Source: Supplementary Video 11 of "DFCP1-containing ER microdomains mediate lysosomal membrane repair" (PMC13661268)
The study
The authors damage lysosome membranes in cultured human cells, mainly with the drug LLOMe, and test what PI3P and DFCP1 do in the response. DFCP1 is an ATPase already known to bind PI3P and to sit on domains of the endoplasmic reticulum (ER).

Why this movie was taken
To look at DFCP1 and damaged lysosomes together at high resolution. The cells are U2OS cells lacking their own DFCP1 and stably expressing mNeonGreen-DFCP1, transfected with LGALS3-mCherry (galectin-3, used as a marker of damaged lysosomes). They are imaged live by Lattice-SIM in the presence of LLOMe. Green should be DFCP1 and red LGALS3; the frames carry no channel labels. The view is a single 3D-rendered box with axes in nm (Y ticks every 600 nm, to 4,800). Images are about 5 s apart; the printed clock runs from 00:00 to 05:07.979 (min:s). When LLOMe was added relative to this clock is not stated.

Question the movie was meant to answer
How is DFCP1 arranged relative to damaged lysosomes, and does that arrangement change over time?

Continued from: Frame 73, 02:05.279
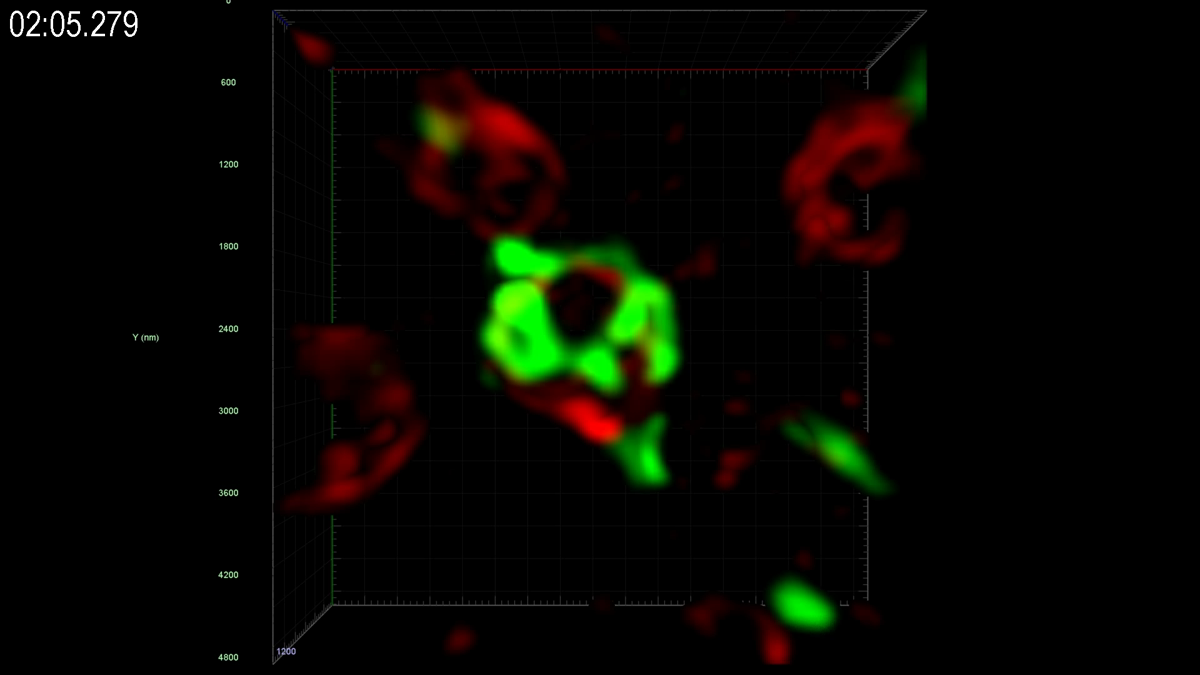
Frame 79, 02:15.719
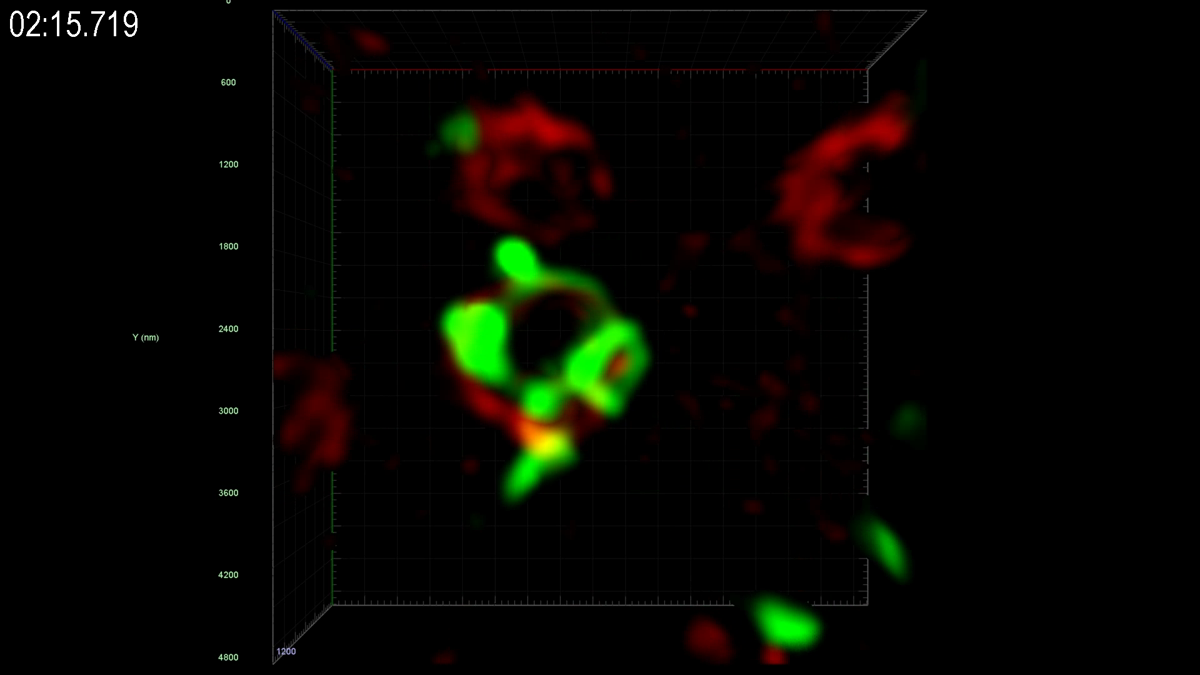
The forked DFCP1 fragment docks on the damaged membrane instead of drifting away. It swings around beneath the lysosome, and its neck overlaps the LGALS3-rich spot slightly at 02:10 and broadly by 02:15. Separation from the main array therefore did not release it; it probably has its own PI3P- or ER-based anchor, depth overlap aside.

The main array first closes into a nearly continuous ring at 02:10. Five seconds later its lower bridge rounds into a knob with only faint links, while a thin DFCP1 arc persists along the LGALS3-lined upper rim. This supports DFCP1 partly encircling the lysosome, although the lower knob lies inside the LGALS3 outline and so probably on a broad face. The far domain, here the one on the side that earlier bore the knob rather than the foot, now loops around an LGALS3-positive patch.

As the lysosome shifts about 0.3 µm, the oblique band's tip barely moves and becomes a protruding knob. That suggests outside anchorage, but the upper neighbour moves the opposite way and a small gap appears, so any tether between them remains uncertain.

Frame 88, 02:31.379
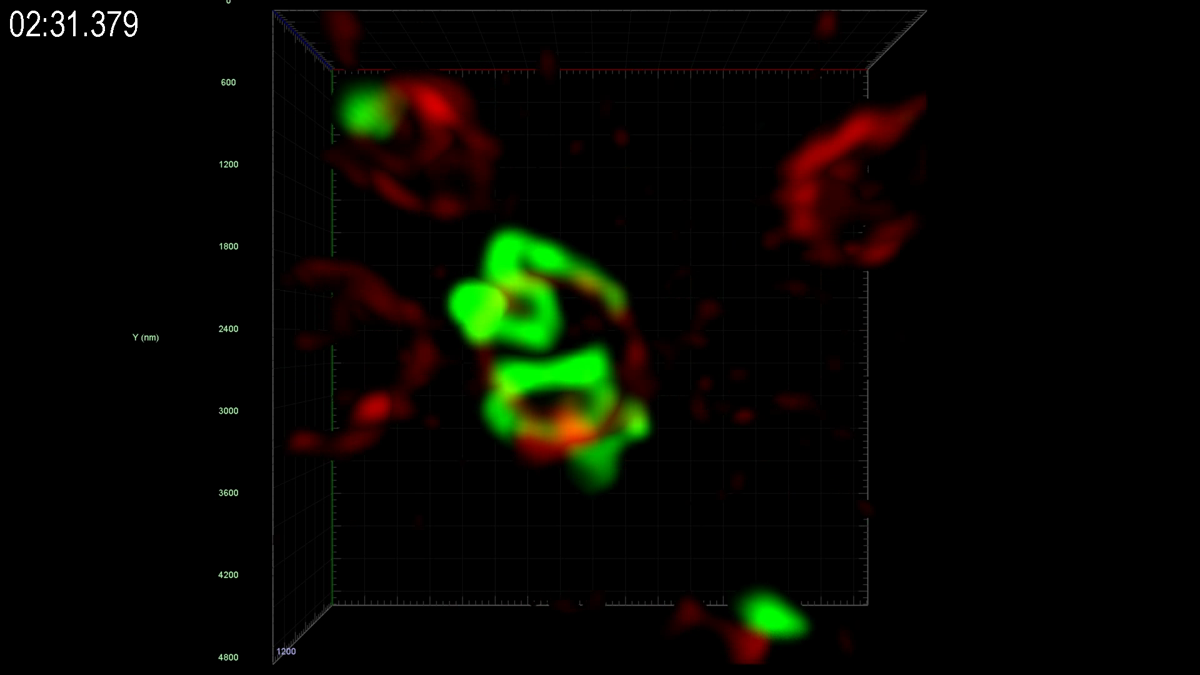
The DFCP1 array on the lysosome reorganises from one broad ring into two loops separated by a narrow gap. By 02:20 the lower knob and the far domain are joined as a bar about 0.8 µm long across the damaged membrane's face. The far domain's loop persists and widens until, by 02:31, it nearly encircles the LGALS3-rich spot. Meanwhile, the opposite domain meets the upper arc's knob at 02:26, then opens within 5 s into a second, smaller loop around a faintly LGALS3-positive centre. Such abrupt opening suggests a folded, DFCP1-bearing strand, probably ER-derived, unfolding or turning face-on more than new recruitment. Over the movie so far, however, this lysosome's DFCP1 signal has about tripled, so slower accumulation probably runs beneath these rearrangements.

The docked fragment swings up to the far domain's lower limb and appears to rejoin it, so its separation was probably reversible.

The upper neighbour departs by almost 1 µm with its own DFCP1 spot, which brightens, while the knob stays behind; this argues against a firm tether. The larger neighbour that abutted earlier approaches again, essentially without DFCP1, reinforcing that recruitment is selective.

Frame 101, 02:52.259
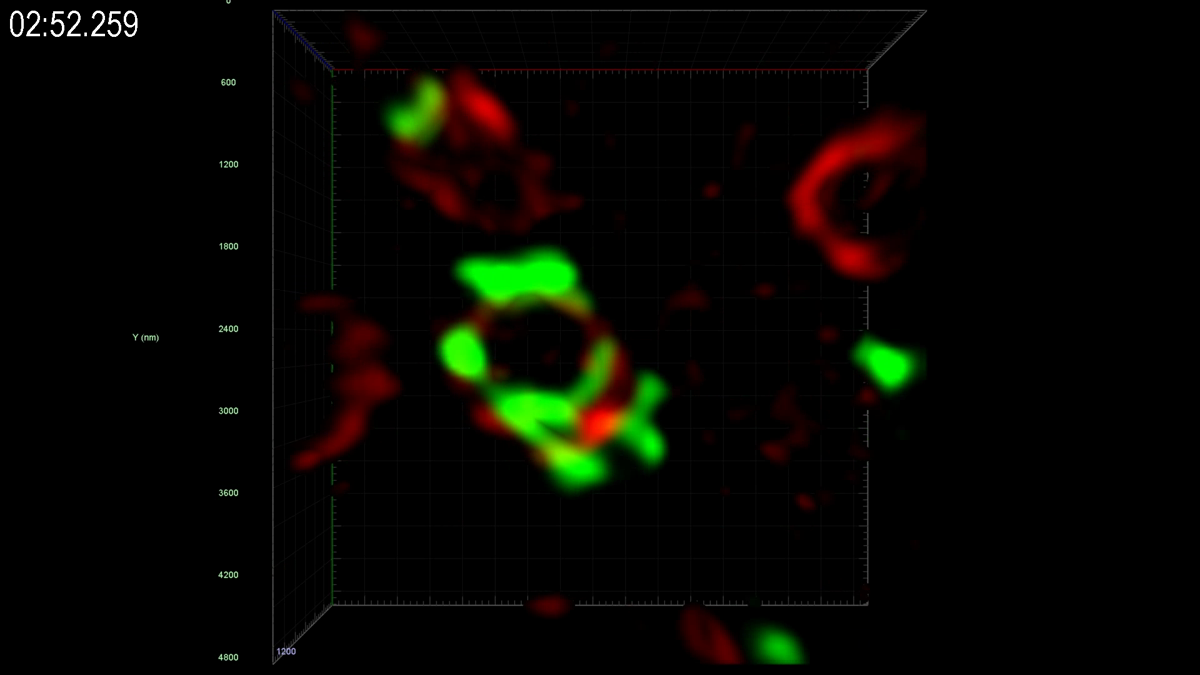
The DFCP1 on the lysosome spreads from two loops into separate segments around the damaged membrane. By 02:36 both loops have changed shape, and the gap between them begins opening. At 02:41 a continuous DFCP1 band runs along the upper rim, rising to a peak where the upper knob was and ending in a rounded end on the flank. Within about 5 s this becomes a straight bar about 1 µm long, leaving that end as a separate, new knob. That speed favours bending or sliding of existing, probably ER-derived membrane over new recruitment, although tumbling may contribute.

By 02:52 the bar and knob lie mostly outside a thin LGALS3 outline, as expected for cytosolic DFCP1 around luminally bound LGALS3. A DFCP1 arc along the far rim instead lies at or just inside that outline, and the lower domain well inside it, so these probably cross a broad face. The dark centre, now about 0.7 µm wide, is therefore probably lysosome lumen, framed only partly at the true rim.

The far loop no longer surrounds the LGALS3-rich spot, so that encirclement was transient or projected. The docked fragment forks again and largely separates, yet stays beside the lysosome, so the reported rejoining was at most brief.

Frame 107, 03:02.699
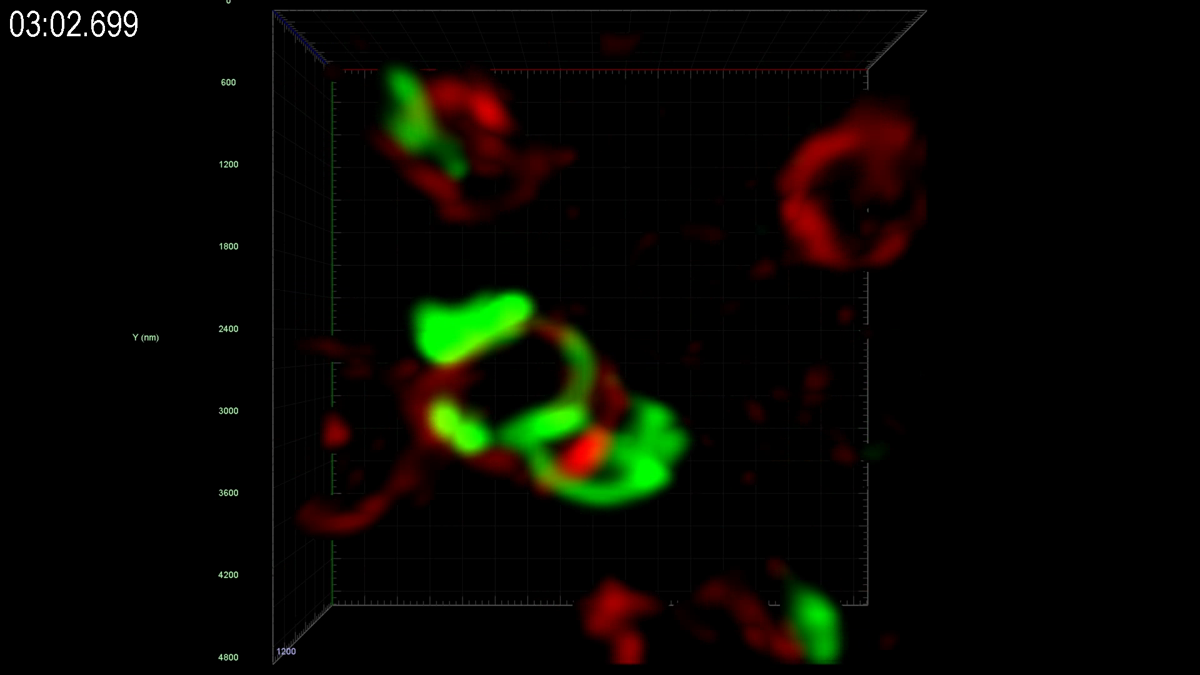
The lysosome's DFCP1 array rebuilds its loop around the LGALS3-rich spot by recapturing the forked fragment. By 02:57 the far domain's lower limb reaches the fragment beneath the spot, and five seconds later they form one thick, continuous strand. This recurrence supports reversible linkage between lasting domains, so the earlier note dismissed rejoining and encirclement too readily, depth overlap aside. The spot may be a damaged bud or a smaller vesicle held by DFCP1-bearing, probably ER-derived membrane.

The bar and knob move about 0.5 µm, while the spot shifts only about half as far, consistent with the lysosome turning as it drifts with attached domains. The DFCP1 arc briefly connects with the bar at 02:57, then a mainly LGALS3-positive stretch separates them; meanwhile the knob becomes two-lobed.

The upper neighbour's DFCP1 patch lengthens to about 0.9 µm along and across its LGALS3 margin, through new recruitment or reorientation. DFCP1 patterning is therefore not peculiar to one lysosome.

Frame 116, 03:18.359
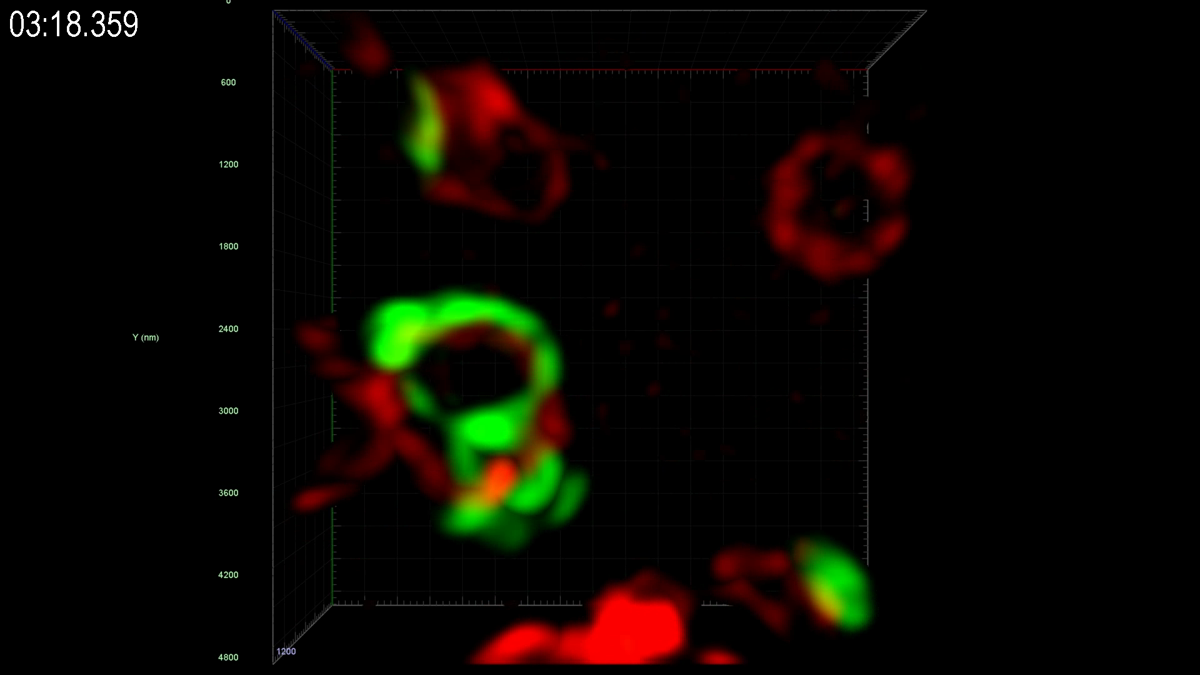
The lysosome's separate DFCP1 segments link into a nearly continuous loop on the damaged membrane. By 03:07 the bar extends onto the upper rim, and five seconds later the two-lobed knob has become a strand joining the bar to the lower band. By 03:18 bar and arc form one band, crossing the stretch that was mainly LGALS3-positive, while the knob-derived strand has thinned. The bar thins as the band lengthens, so redistribution of existing DFCP1-bearing membrane probably contributes, alongside possible recruitment or tilting. Along the upper and far rims LGALS3 lines the loop's inner edge, as expected if cytosolic DFCP1 lies outside a luminally exposed membrane. The loop's lower side instead runs some 0.3–0.5 µm inside the LGALS3 margin, so it probably crosses a broad face: a tilted or off-centre collar rather than one around the whole outline.

The loop around the LGALS3-rich spot persists to 03:07, then breaks into strands and a separate outer fragment that remain beside the lysosome. Linkage there is therefore again reversible.

The upper neighbour's DFCP1 shrinks to a compact patch, then reappears as a thin strip along its margin, making the earlier lengthening more likely reorientation than lasting recruitment. Another LGALS3 ring remains DFCP1-free despite its nearly complete outline.

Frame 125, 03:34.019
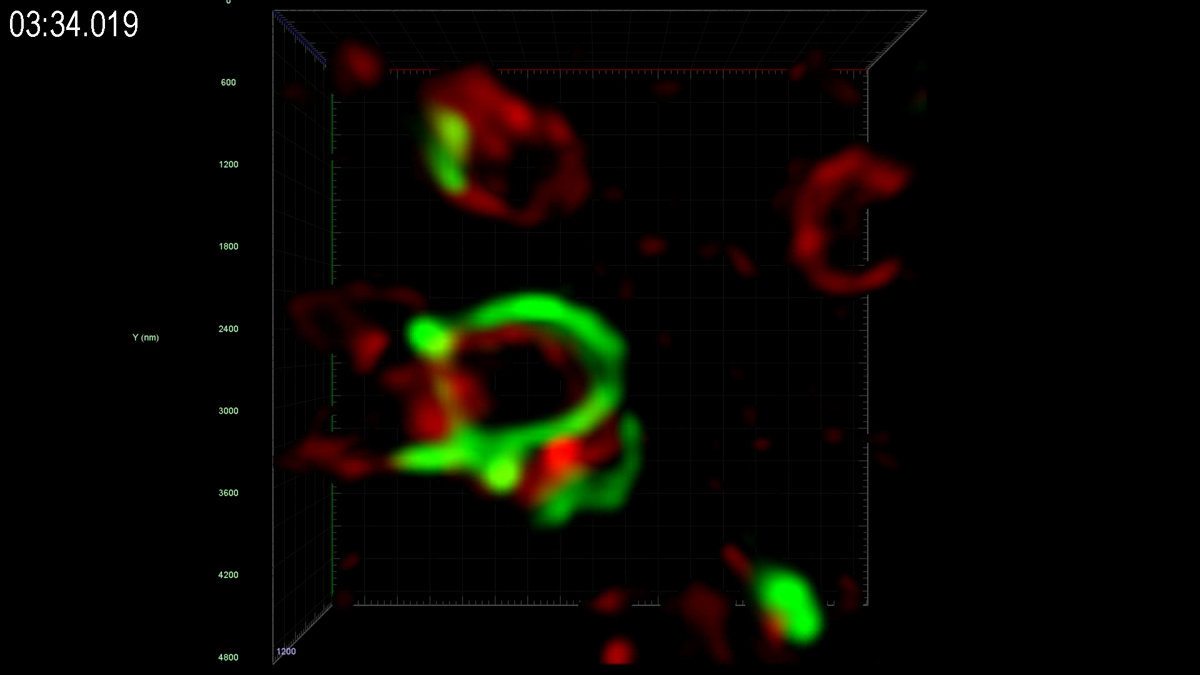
The lysosome's tilted DFCP1 loop holds its shape for more than 15 s, although its attached strands keep remodelling. As the lysosome drifts by about 0.5 µm, DFCP1 continues to follow the upper and far rims about 0.2–0.3 µm outside an increasingly complete LGALS3 lining. This supports cytosolic DFCP1 against a luminally labelled membrane there, but the loop's lower side still crosses inside the LGALS3 margin, so it embraces part of the lysosome rather than wrapping it all. The flank facing the LGALS3-positive neighbour has only a thin DFCP1 trace.

By 03:23 the loop's thick end swings outward as a process about 0.4 µm long; it thins, then appears as a compact knob at 03:34. Below, a two-lobed DFCP1 bar separates partly from the loop by 03:28, then rejoins within 5 s, its tip reaching another LGALS3 structure. Such speed fits flexible, probably ER-derived membrane bending or retracting, though tilting could contribute.

The strand beneath the LGALS3-rich spot detaches from the main array by 03:28 and shifts to its outer side, yet stays close, again suggesting independent anchorage. The upper neighbour keeps its DFCP1 strip.

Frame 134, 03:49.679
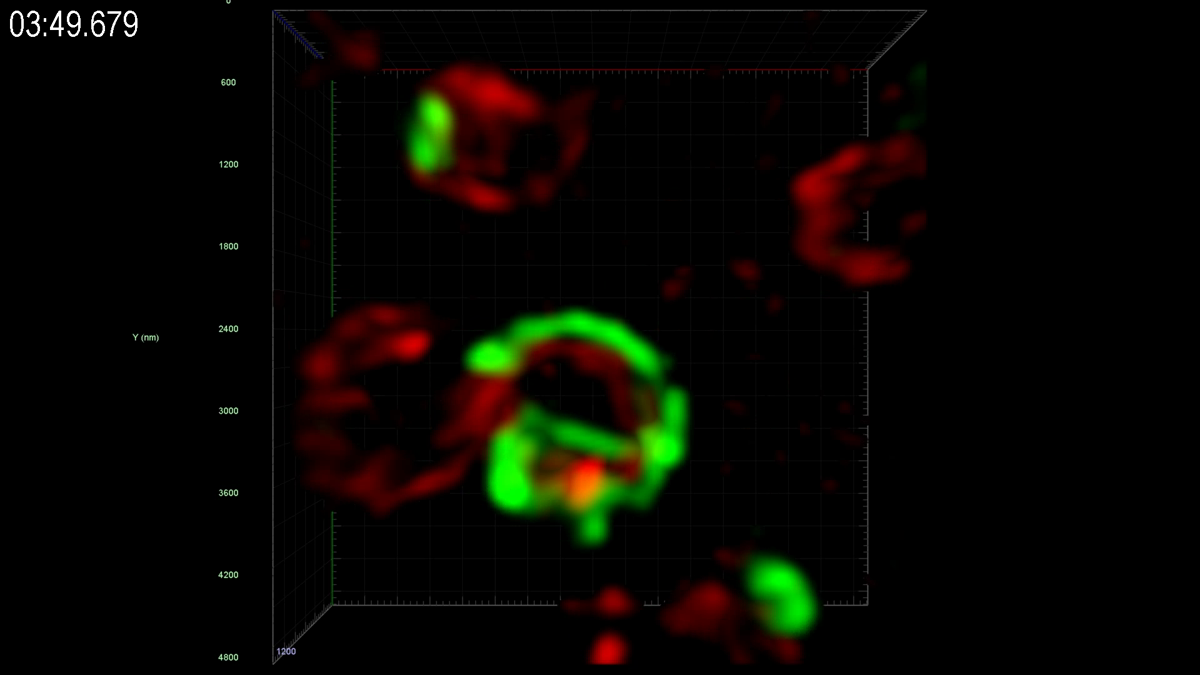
The DFCP1 collar first closes, then opens into an upper arc and a lower loop around the LGALS3-rich spot. At 03:39 DFCP1 fills the weak flank beside the neighbour, while the lower bar thins into a process reaching about 0.7 µm along that neighbour. Five seconds later both flank signal and process are gone, and DFCP1 has gathered into a thick patch near the process's base, suggesting retraction, though tilting could also remove the process from view.

The lower band meanwhile splits. One strand crosses the lysosome, and by 03:49 it joins the patch and the strand beneath the spot to form the loop, with a short stalk below. Loop formation around the spot therefore recurs, through relinking of lasting, probably ER-derived domains.

The neighbour now shows a larger, still DFCP1-free LGALS3 outline, so the LGALS3 pieces noted beside the bar probably belonged to it. Where the two lysosomes abut, DFCP1 is absent again; close apposition may exclude ER.

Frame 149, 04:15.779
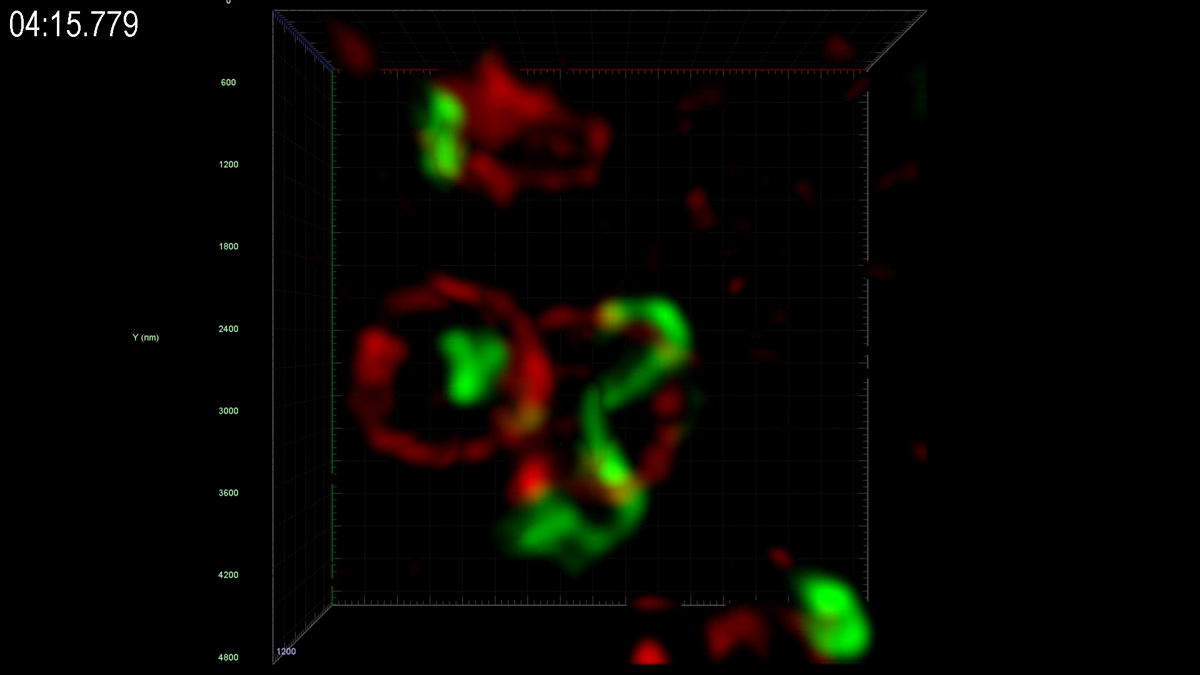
The DFCP1 collar comes apart within about 10 s and the lysosome loses about half its DFCP1 signal, while its LGALS3 label remains. The upper arc pulls back from the shared flank by 03:54 and curls into a hook, leaving LGALS3 bare there. The thick patch beside the neighbour becomes a fainter loop around the LGALS3-rich spot, then disappears by 04:00, just as a two-lobed DFCP1 bar about 0.7 µm long appears across the neighbour that had lacked DFCP1. Transfer of a DFCP1-bearing membrane is possible, but the neighbour gains only about a third of what the lysosome loses; the rest may have dispersed, perhaps as PI3P fell, or left the shallow imaged depth. Arrival from another depth or new recruitment would also fit the neighbour's gain. By 04:15 its bar is a three-lobed patch inside the outline, probably on its upper or lower face.

On the first lysosome, a strand repeatedly links and parts across the face, ending as a zigzag that leaves the far rim mostly LGALS3-only. DFCP1 beneath the spot persists, and the upper neighbour's strip brightens, so the loss is local rather than general fading.

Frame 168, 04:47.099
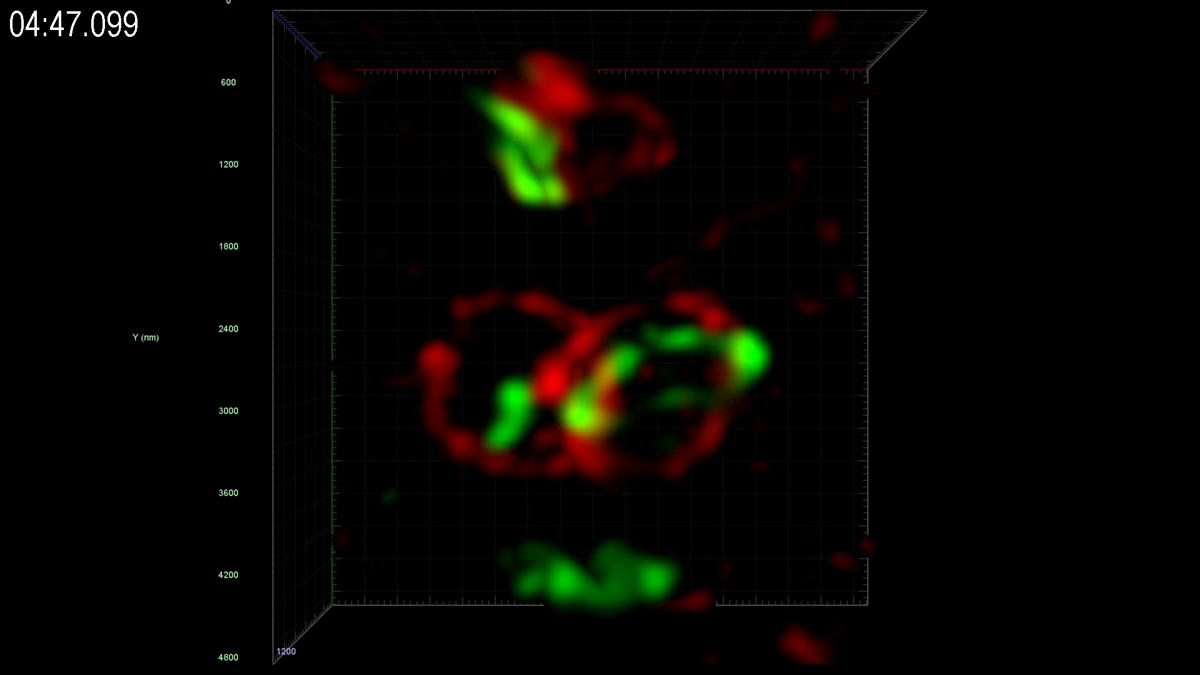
The lysosome's DFCP1 reorganises from a zigzag into an elongated loop, then opens again, while the domain beneath it finally leaves. By 04:31 two strands run across the damaged membrane as a narrow loop about 1.4 µm long; within 5 s its lower side opens to make a hairpin, and that limb fades by 04:47. This fits relinking and parting of flexible, probably ER-derived strands on a broad face, with tumbling also altering the view.

The lower DFCP1 domain separates between 04:21 and 04:31 and ends about 0.5 µm from the LGALS3 rim, whereas the LGALS3-rich signal stays at the flank shared with the neighbour. The firm anchorage suggested earlier was therefore temporary.

The neighbour's DFCP1 bar nearly vanishes at 04:26, leaving only signal near the shared flank, then returns faintly and forms a bar again by 04:47. The same patch may have turned out of the imaged depth, or been lost and recruited afresh, so lasting acquisition is not shown. The upper neighbour's strip gains signal, roughly doubling over the interval, and resolves into parallel strands at 04:47, supporting bundling. DFCP1 now overlaps LGALS3 at the shared flank, weakening the idea that close apposition excludes ER.

